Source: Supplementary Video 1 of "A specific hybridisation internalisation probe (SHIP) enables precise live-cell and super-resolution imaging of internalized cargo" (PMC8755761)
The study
The authors adapt to microscopy an assay meant to tell internalised cargo from surface-bound cargo. An antibody carries a fluorescent single-stranded DNA probe (FIP); a complementary DNA strand carrying a dark quencher (QP), designed to act on probe exposed outside the cell, is added later. The model is antigen uptake through the B cell receptor in A20 D1.3 mouse B lymphoma cells expressing an IgM receptor.

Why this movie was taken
It tests the assay in living cells at an early stage of uptake. Cells on a fibronectin-coated dish were labelled on ice with two anti-IgM antibodies, which bind the receptor and act as surrogate antigen, then moved to 37 °C for 10 min before recording. Left panel: Alexa Fluor 488 anti-IgM, the control without DNA probe. Right panel: ATTO-FIP-IgM. Both use a Turbo intensity colour scale (blue low, red high). QP was added about 40 s into the recording without stopping acquisition. Spinning disk confocal, one slice, one frame every 5 s; the clock (min:s since endocytosis was triggered) runs from 10:00 to 18:10. Scale bar 5 µm.

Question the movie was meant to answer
How do the distribution and intensity of the signal in each channel compare before and after the quencher is added, and over the following minutes?

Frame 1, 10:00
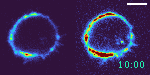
This A20 D1.3 B cell has begun responding to surrogate antigen, but most of its IgM receptor is still at the surface. Anti-IgM is bivalent, so it crosslinks B cell receptors into clusters. From other work, such clusters signal through the Igα/Igβ chains and Src-family and Syk kinases, and receptors in them enter by clathrin-mediated endocytosis, the best-characterised route [PMC9097226], and by a clathrin-independent route using endophilin A2 [PMC8419706]. Endosomes then process the antigen for MHC II presentation.

Ten minutes after warming, both anti-IgM labels trace the plasma membrane. They concentrate in the same uneven patches, with the densest along one stretch of cortex, as expected for receptors gathering into clusters, though membrane folds could add to the brightness. Faint extensions outside the rim are probably microvilli or small ruffles carrying receptor. Inside, ATTO-FIP-IgM shows one distinct spot with weaker signal around it, near the side of the cell with less label; Alexa 488 anti-IgM is barely detectable there, which may only reflect its dimmer display. This is probably an early endosome or a group of vesicles, but a single slice cannot exclude a deep membrane invagination still open to the medium.

The quencher will test that: QP should hybridise to exposed FIP and darken it, sparing probe enclosed in vesicles, while the Alexa label, lacking DNA, should report receptor regardless of location.

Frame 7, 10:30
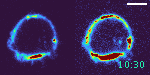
The B cell is reshaping its cortex while crosslinked receptor builds into denser patches. The nearly round cell becomes dome-shaped as its most heavily labelled side flattens and then bows inward, and the receptor patch there lengthens. On the flank nearest the internal spot, a second cluster builds progressively from about 10:10. The membrane between the two has lost most of its label by 10:30, while the opposite flank bulges out with weaker labelling.

Both antibodies show these changes, so they reflect receptor and membrane rearrangement rather than the DNA probe. Actomyosin contraction and cortical flow, known to move receptor clusters in B cells, probably contribute. They cannot be the whole story, because Alexa 488 anti-IgM in this slice rises by about 40% between 10:00 and 10:30: membrane must also be folding here or moving into focus.

The internal FIP spot stays well inside the rim and dims by 10:30, perhaps drifting out of focus. Alexa 488 now shows faint puncta nearby, supporting shared cargo in vesicles without proving closure. QP is not yet due, so this is the unquenched baseline, already shifting within seconds.

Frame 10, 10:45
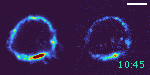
Most crosslinked receptor in this slice of the B cell is still exposed to the medium at 10:45, because QP reaches it almost at once. ATTO-FIP-IgM keeps brightening, like Alexa 488 anti-IgM, through 10:40, then loses at least four-fifths of its signal around the membrane within one 5 s step; the true loss is larger, since the rim was saturated. Alexa 488 falls by only a few percent and keeps its rim and dense patch. The receptor has therefore not left the surface. Such speed fits QP hybridising to accessible probe, far faster than endocytosis could clear a membrane. The flank cluster nearly vanishes in FIP but only weakens modestly in Alexa, so it was mainly surface receptor.

Faint FIP puncta persist inside near that flank, with weaker ones deeper. They stand out partly because membrane haze is gone, so they need not be new. Their survival favours closed vesicles over open invaginations, though QP may enter narrow pockets slowly.

The dense patch retains some FIP, strongest toward one end. Hybridisation is probably incomplete in this crowded, folded membrane, but vesicles just beneath it could contribute.

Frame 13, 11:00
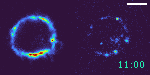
Quenching of exposed receptor on this B cell nears completion, leaving FIP in discrete puncta that are probably sheltered from QP. Most of the remaining FIP rim and the diffuse part of the dense patch fade by 10:50, with slower loss afterwards, so hybridisation there was still incomplete at 10:45. Alexa 488 still outlines the whole membrane.

The surviving FIP does not simply follow receptor density. Its strongest punctum lies at one end and the inner edge of the dense patch, while the patch's Alexa-densest stretch keeps little. This favours constricted pits or newly closed vesicles just under the membrane, although tightly packed clusters could also exclude QP. The flank cluster condenses into a compact spot in both labels, so my earlier "mainly surface receptor" needs qualifying: part of it looks protected. A deeper FIP punctum sharpens too, perhaps by moving into focus.

Meanwhile the cell rounds up as its bulging flank retracts, and the dense patch becomes less intense and more broken up, consistent with continuing cortical remodelling.

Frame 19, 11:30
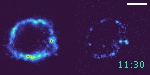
The B cell is gathering protected FIP-labelled receptor at its flank while its other sheltered pools fade. By 11:10 the flank spot resolves into two touching FIP puncta, and just inside it scattered weak signal condenses into a separate punctum that is clear by 11:20. This probably reflects clustering or fusion of small vesicles, though movement into the slice would look similar. Alexa 488 is bright at the flank spot but faint at the inner punctum, so that one holds modest cargo visible mainly because nothing quenched surrounds it.

The punctum at the edge of the dense patch dims, as does one on the opposite cortex. QP may still be entering open pits, or they may be leaving focus. Uniform bleaching is less likely, since the flank signal rises.

Alexa 488 also fades and broadens in the patch as the adjoining cortex loosens and bulges outward beside the flank spot, probably a ruffle or bleb, so receptor there is spreading or leaving the slice.

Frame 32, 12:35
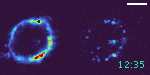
The B cell now shows a sheltered pool of antigen deep in its cytoplasm while receptor gathers into denser cortical patches. The earlier inner FIP punctum fades by 11:35 and the flank puncta by 11:50. At 11:55 a bright FIP punctum appears about 2.5 µm inside the rim, where none was visible 5 s before; from 12:05 it sits about 3.3 µm inside, with only a faint Alexa 488 counterpart, then dims from about 12:25. It is probably an early endosome. No path from the flank is seen, so it may have entered from another plane rather than travelled inward.

Meanwhile Alexa 488 condenses into a compact cluster away from the dense patch. FIP there brightens until 11:45, then mostly disappears by 12:00 while Alexa 488 stays bright, so a sheltered pocket left focus or was reached by QP. The flank spot spreads along the cortex as its bulge retracts and the cell rounds up. The dense patch tightens and extends toward the flank. FIP stays weak across most of these Alexa-rich zones. Hybridised probe should stay dark, so most receptor there was reached by QP, though some could have entered since.

The FIP punctum at the dense patch rebrightens by 11:50 and persists. This corrects my earlier suggestion that QP was entering it: focus changes or vesicle clustering fit better, and it is probably closed.

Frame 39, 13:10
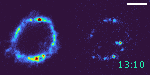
The B cell keeps its sheltered antigen mobile while its cortex redistributes receptor that QP has mostly darkened. The inner FIP punctum rebrightens by 12:50, probably refocused or gathering vesicles, so its earlier dimming was not loss of cargo. It then shifts toward the flank cortex, from about 2.6 to 1.8 µm inside the rim, leaving a weaker companion on its inner side. Part of this shift is the cell reshaping around it, so the endosome may be moving in both directions, or simply jostling, rather than travelling steadily inward. It still has little Alexa 488, and its long survival in QP supports a closed compartment.

At the surface, the flank Alexa 488 patch thins into weaker foci, and the dense patch splits from a strip into separate spots. A faint ruffle beside the compact cluster protrudes around 12:40–12:50, then merges into the rim by 13:05. FIP in that cluster rises, then falls as Alexa 488 rebrightens, so the two do not track each other; a little sheltered cargo probably passes through a cluster whose receptor QP has otherwise reached. The dense patch keeps its FIP punctum despite fluctuations, as expected for protected cargo.

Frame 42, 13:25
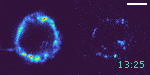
The B cell is rounding up again, and its sheltered antigen shifts little while cortical receptor rearranges. The dense patch breaks into separate spots: by 13:25 its brightest site has changed, and the spot that closed a small membrane loop at 13:10 has faded. That spot has almost no FIP even though it lies slightly inward, so the loop is probably a surface fold that QP could enter. The surviving FIP punctum lies beside it, on the patch's inner edge. The compact cluster slides toward the flank as its ruffle retracts.

On the far side, a broad protrusion narrows to a thin Alexa 488-positive, FIP-dark process as the cell body draws away, probably a retraction fibre carrying receptor quenched at the surface.

The inner FIP pair shifts little relative to the cell. Its brighter member dims and blurs by 13:25. The dense patch's FIP punctum dims with it, and total FIP in the slice falls by nearly half, so both have probably left focus together. At 13:20, two faint Alexa 488 puncta match the pair, strengthening the case for shared endosomal cargo.

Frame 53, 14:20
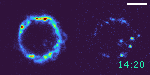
The B cell is packing FIP-dark receptor into tight clusters, while sheltered antigen gathers near the flank cortex. Alexa 488 anti-IgM builds into a dense bar where the compact cluster lay as the membrane there flattens, and an elongated patch on the far side shrinks to one intense spot by 14:10. FIP is nearly absent from that spot and rises only weakly along the bar, so dense clustering did not keep receptor out of QP's reach. The faint rise could be incomplete quenching or sheltered vesicles moving into the slice, but not fresh uptake of probe already darkened.

The inner pair's brighter FIP punctum rebrightens by 13:50, supporting its earlier loss of focus. By 14:00 a bright punctum sits about 1.5 µm further out, just inside the rim, with a weak spot left behind: probably transport, though a different vesicle entering focus is possible. A second punctum brightens beside it, about 1 µm inside the rim. The first remains bright through 14:20, arguing against its cargo being exposed to QP.

The dense patch's FIP punctum travels flankward with the neighbouring Alexa 488 spots, partly by whole-cell drift, suggesting a link to the cortex. The flank extends a ruffle, and the far-side process fades.

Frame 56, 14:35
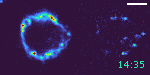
The B cell is pushing its flank into a pointed protrusion, and sheltered antigen moves that way. The ruffle, still separate from the rim at 14:25, becomes the cell's leading point by 14:30, probably through actin-driven protrusion with cell contents following. A small cluster at its tip carries both labels and advances about 1.3 µm with it, so some protected receptor, perhaps a vesicle or tight fold, travels with the ruffle. The FIP puncta behind shift outward too, farther than the trailing edge, so drift alone does not explain this.

The punctum near the flank rim dims progressively from 14:25. My case for its protection is therefore weaker: defocus is likelier, as neighbouring puncta also dim, but recycling to the QP-exposed surface is possible.

As the bar's cortex bulges outward, its Alexa 488 anti-IgM splits: one end disperses while the rest compacts flankward. A FIP focus beside the compacting end becomes about as bright as the neighbouring puncta by 14:35, so some sheltered receptor may lie there. Where receptor condenses beyond the dense patch, away from the flank, Alexa 488 brightens while FIP fades, so receptor density and shelter from QP do not track each other.

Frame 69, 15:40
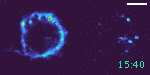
The B cell retracts its flank protrusion and draws sheltered antigen back with it. By 15:10 the point has rounded off, yet its tip FIP punctum survives at the rim, favouring a vesicle or well-sealed pocket over an open fold. A bright FIP punctum moves from about 0.5 to 1.8 µm inside the rim between 14:40 and 15:10, then stays near there. Several others separate behind it, and one has a faint Alexa 488 match through 15:30, consistent with shared endosomal cargo. That one disappears from both labels by 15:40, so it probably moved out of the slice or joined a neighbour rather than being quenched.

The bar condenses again by 15:10, then shrinks to one dominant Alexa 488 spot. FIP concentrates just flankward of that spot from 15:15, so a small share of the receptor there appears sheltered, in a vesicle or a sealed pocket. Away from the flank, an Alexa 488 spot looks detached inside the rim but lacks FIP: probably a fold that QP could enter, although receptor taken in after quenching would look the same.

The dense patch spreads as its FIP punctum fades. Alexa 488 foci appear along the flank, and a thin FIP-dark process extends on the far side.

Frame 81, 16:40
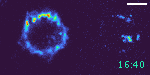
The B cell is packing FIP-dark receptor into a long arc opposite the dense patch, while its sheltered antigen clusters near the flank. Alexa 488 anti-IgM rebuilds along the former bar from 16:00. The detached spot rejoins the rim and becomes one of the brightest sites by 16:20, still without FIP, supporting an open fold. FIP along the arc rises only as a weak string of foci, so QP had reached most of the receptor gathering there. The bright FIP punctum at its flankward end lasts through 16:25, then becomes faint and diffuse. Defocus or dispersal could explain this, but late QP entry weakens my case for internalisation there.

Inside, separate FIP puncta draw together by 16:20, matched by faint Alexa 488, probably endosomes tethering or fusing, although overlap in the slice is possible. An Alexa 488 spot appears inside the ruffling flank membrane but lies beside, not on, the rim FIP, so it is probably another fold. The dense patch thins as a ruffle spreads there, and the far-side process disappears.

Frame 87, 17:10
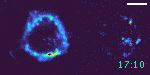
The B cell is condensing receptor again at the dense patch while the arc opposite loosens. From 16:50, two Alexa 488 foci there intensify in place and join into a strip, its centre the brightest site by 17:05, as the arc fades into beads and a faint ruffle spreads outside it. No receptor visibly travels between them, so local cortical gathering, folding or a tilt of the cell fits better than bulk flow. The strip's weak FIP punctum stays small, then becomes diffuse by 17:10, so nearly all the receptor condensing there had already been reached by QP.

At the arc's flankward end, FIP recondenses into a bright punctum by 16:55. Hybridised probe would be unlikely to recover, so my suggestion of late QP entry looks weak; defocus or dispersed vesicles fit better.

The inner FIP group peaks near 16:45–16:50, then dims and loosens, with faint Alexa 488 puncta alongside, favouring loosely associated endosomes over complete fusion. The flank-rim FIP persists. Beyond the far side, a thin FIP-dark process crosses the slice, apparently detached.

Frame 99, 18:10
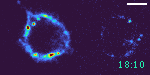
The B cell packs FIP-dark receptor into very tight clusters while its sheltered antigen stays mostly near the flank. Where the arc meets the far side, Alexa 488 beads gather from 17:40 and become two intense spots by 18:00. One then sits inside the membrane as the cortex draws into a point beneath a thin process, probably a retraction fibre. The inner spot lacks FIP and its neighbour has only a trace. QP therefore reached this receptor before or during clustering; the inner spot may be a fold or a vesicle that closed after quenching, which FIP cannot distinguish.

The dense patch resolves into separate spots, again with weak FIP. A looser flank Alexa 488 patch gathers by 17:30 but disperses by 18:00, so clustering is reversible.

The inner FIP group brightens around 17:30–17:40, then loosens and dims, while the flank-rim signal splits into smaller spots. The punctum on the arc fades, then recovers by 18:10, favouring focus changes over quenching. More than seven minutes after QP, Alexa 488 still outlines the cell and FIP persists chiefly as puncta: most receptor in this slice was reached by QP and still marks the rim, and a small fraction is probably enclosed in vesicles.

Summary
Anti-IgM crosslinks IgM receptor on this B cell. From other work, such clusters signal and enter by clathrin-mediated endocytosis [PMC9097226] and by an endophilin A2-dependent, clathrin-independent route [PMC8419706], bound for antigen processing. At 10:00 both labels lie mostly on the plasma membrane, with one clear FIP spot inside. By 10:30 receptor has built into denser patches as the cell reshapes, partly because more labelled membrane folds or moves into the slice. At 10:45 QP reaches accessible probe: FIP collapses around the membrane while Alexa 488 anti-IgM stays, so receptor has not left. By 11:00 FIP survives mainly as puncta.

Afterwards the cortex repeatedly gathers and disperses receptor, while the flank protrudes (14:30) and retracts (15:10). FIP puncta shift, dim and recover near the flank through 18:10, probably as endosomes moving through the slice.

Hybridised QP probably stays bound, so FIP-dark receptor was exposed at some time after QP addition but could since have been internalised, and later FIP rises are sheltered cargo moving or refocusing rather than new uptake of exposed receptor.

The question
The movie answers the comparison clearly. Before QP (10:00–10:40) both labels share the same rim and patches; the inner signal looks clearer in FIP, partly because FIP is displayed brighter and saturates at the rim. Between 10:40 and 10:45 membrane FIP falls by at least four-fifths, with further loss until about 11:00, while Alexa 488 falls by only a few percent. From 10:55 to 18:10, total FIP fluctuates between about 2% and 5% of its 10:40 value, an upper bound because that value was saturated. It recovers repeatedly, but its average is lowest near the end, so some bleaching or late quenching is possible. It remains as puncta, inside and at the cortex, while Alexa 488 still outlines the cell and locally brightens.

It only partly shows that the puncta are internalised. Sheltered folds and incomplete quenching remain possible at the rim, and one slice of one cell, without an endosome marker or a cell left without QP, cannot give the internalised fraction. The study's 20 min movie supports the assay: there a central cluster visible in both labels survives QP while rim FIP is lost.

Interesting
First, the densest receptor clusters often lack FIP, including two intense spots at 18:10, one inside the rim. Clustering may not be enough for early uptake, or the inner spot may have entered after quenching. I am confident of the mismatch, not its cause. Z-stacks with a membrane dye, plus removal of surface label by acid wash, would distinguish folds from vesicles.

Second, nearly all bright FIP puncta deep inside the cell lie toward one flank, where they repeatedly draw together and loosen. The simplest guess is that a large, off-centre nucleus leaves room for endosomes only there; the study's Rab5 and Rab7 movies show FIP puncta avoiding a large dark region, probably the nucleus, and gathering in marker-rich cytoplasm. Gathering at the centrosome could add to it. Confidence is high for the bias, low for the mechanism. Nuclear and centrosome markers in 3D, with nocodazole, would test it.

Third, surface clusters form and disperse within tens of seconds, often alongside ruffling or cortical bending. Actomyosin may gather receptor reversibly, though folding or tilt could mimic this: total Alexa 488 in the slice itself changes by tens of percent within a minute. Confidence is moderate. Volumetric imaging with an actin reporter, and latrunculin or myosin inhibition, would test it.

